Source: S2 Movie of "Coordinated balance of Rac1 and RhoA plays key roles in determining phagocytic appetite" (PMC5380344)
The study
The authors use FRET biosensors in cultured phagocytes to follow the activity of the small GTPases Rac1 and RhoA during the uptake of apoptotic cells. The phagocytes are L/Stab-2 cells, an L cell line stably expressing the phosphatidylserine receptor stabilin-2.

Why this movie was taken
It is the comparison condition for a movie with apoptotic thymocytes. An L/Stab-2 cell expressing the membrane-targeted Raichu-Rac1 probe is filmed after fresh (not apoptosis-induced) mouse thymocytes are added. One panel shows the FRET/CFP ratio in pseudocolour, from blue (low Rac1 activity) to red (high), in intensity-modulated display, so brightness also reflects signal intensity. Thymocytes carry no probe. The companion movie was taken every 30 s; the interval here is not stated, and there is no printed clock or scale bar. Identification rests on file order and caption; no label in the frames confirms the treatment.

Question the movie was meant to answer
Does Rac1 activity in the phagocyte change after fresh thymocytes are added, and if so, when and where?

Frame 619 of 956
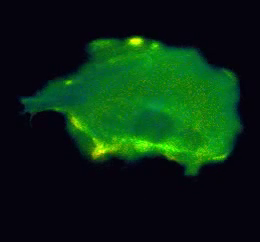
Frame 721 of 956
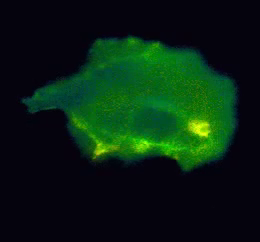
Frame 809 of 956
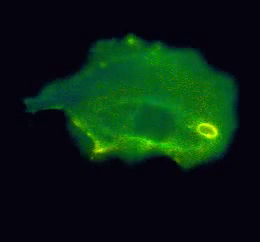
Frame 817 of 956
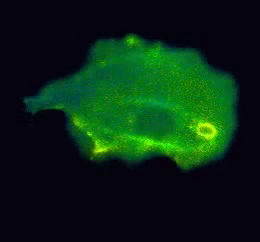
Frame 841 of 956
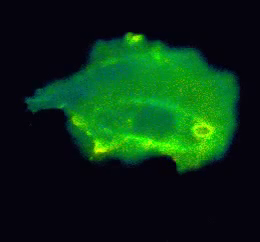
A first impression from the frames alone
Edge ruffles quieten while the central cup is Rac1-active, then one edge site renews as the cup wanes. Seen: corner lines and upper-rim knob are active at 619-653; the central patch grows at 681-721 as they fade; most edges stay quiet at 735-789; the upper-rim knob renews at 841 as the ring begins to weaken. Inference: cup and edge may compete for a limited pool of Rac1 activators, Arp2/3, actin or membrane. The notes mention the transfer to the cell body but not the later return. Only one alternation is visible, and body brightness falls and rises in the same order, so optical effects and coincidence are strong alternatives.

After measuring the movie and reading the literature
Cell edge pauses during one Rac1 cup
In one cell, edge advance slowed and edge Rac1 signal fell modestly while one Rac1-bright ring formed near the nucleus, and part of the edge later recovered; the dramatic dimming and brightening seen by eye is mostly a brightness change of the whole picture, and one event cannot show whether ring and edge compete.

What could not be tested comes first: raw CFP and FRET images with fixed scaling, more than one cup in this condition, and any perturbation. Everything here is one event in one cell, and ratio measurements in two other Rac1 movies do not repeat it (0 of 2).

The first reader saw edge ruffles quieten while a Rac1-bright cup stood beside the nucleus, then one edge site renew, and suggested competition for a limited pool.

The cup is real: its ratio index rises from 0.58 to 0.69 and returns to 0.57. The striking edge swing is mostly a brightness change of the whole picture. Raw brightness at six of six edge sites opposes the cup, but so does the cell body, whose hue barely moves; after division by body brightness only one of six sites, the upper knob, still opposes it. What drives the gain is unknown. Display autoscaling is possible, but gain starts to fall before the cup is the brightest patch and falls as much at frame 449 without a new cup. Lamp or focus changes remain possible.

A smaller change survives. The ratio falls in eight of eight edge sectors at cup onset, against four of eight in the preceding interval. With gain regressed out, protrusion drops by about 110-140 pixels per four images during the cup, returns to normal at 815-880, then drops again after 880. By the end, three of eight sectors have regained at least half of their ratio loss and five have not. The mean edge ratio goes 0.475, 0.444, 0.446. The upper knob recovers slowly; the upper-right corner region is not quiet throughout. So 'quieten, then one site renews' is partly right, though much weaker than it looks.

Competition is not shown. For it: the timing, the eight-sector fall, the brief return of protrusion, and a detrended correlation of -0.82. Against it: incomplete return, a second protrusion low when the cup is weaker, an edge ratio already drifting down, and steady edges in S1 and S7 while a central patch rises or falls. A cell-wide retraction, an inward-moving ruffle or chance timing fit as well.

The paper shows this cell in Fig 2A, with the ring in a darker cell at 50 min, but neither mentions nor plots edge against cup. Opposition between engulfing and crawling is an established idea in Dictyostelium; the review PMC10212538 calls it unclear in mammalian cells and names limiting Arp2/3, actin or RAC1 as possible causes. What is left is one mammalian example with an unknown cause.

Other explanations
1. Competition for activators, Arp2/3, actin or membrane: about 15%. For: 8 of 8 sectors fall, protrusion stalls then briefly returns. Against: 5 of 8 sectors do not recover; protrusion low again after 880; 0 of 2 other movies show it.
2. Pre-existing decline, adaptation, probe drift or coincidence: about 40% as main cause of the residual. For: edge ratio already falling, Fig 2B fresh curve drifts down. Against: fall steepens at onset; body ratio steady.
3. Cell-wide retraction or adhesion change, or a ruffle moving inward to form the cup: about 35%. For: retraction at 670-740; lower-right edge line at 641-653. Against: ruffle path not resolved, no bright field.
4. Display, focus or lamp change explains everything: about 10%. Against: residuals survive a linear gain correction. A nonlinear display or focus change is not excluded.
Needed and not possible here: raw CFP and FRET with fixed scaling; many cups; triggered cup with remote edges measured.

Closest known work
Nearest idea, opened: PMC10212538, review: macropinocytosis and migration oppose each other in Dictyostelium, perhaps because Arp2/3, actin or RAC1 is limiting; unclear in mammalian cells. Same idea. Left as new: one mammalian-cell example of an edge pause with a Rac1 cup, cause unknown.
PMC5380344 (source, opened): same probe; Rac1 at cups; no cup-edge comparison.
PMC6304743 (passages opened): shared cup and pseudopod machinery; high macropinocytosis inhibits migration in Dictyostelium.
PMC7616836 (keyword passages): no competition passage found.
Abstract only: PMC8236918 (CYRI-A, RAC1 at macropinosomes), PMC8203412 (Rac1 must switch off for completion). Veltman 2015 is cited by the review but not found in search.

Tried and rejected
Raw-brightness correlation: rejected, confounded by gain. My first claim that the edge does not come back: too broad, since 3 of 8 sectors recover by ratio and gain-corrected protrusion briefly returns. My first claim that gain loss coincides exactly with the cup being the brightest patch: withdrawn; gain falls earlier, and also without a new cup. Area rebound (+290 px): about what gain predicts (+220), so not used. S7 cup and edge brightness r -0.72, but ratio r +0.31 and -0.08; S1 edge mean r -0.21, p90 0.00. Edge-top brightness against cup, detrended, only -0.25 (P 0.18). Body brightness is the gain standard and assumes constant body probe; hue is from compressed eight-colour video. Windows overlap, so ranks are not independent tests.

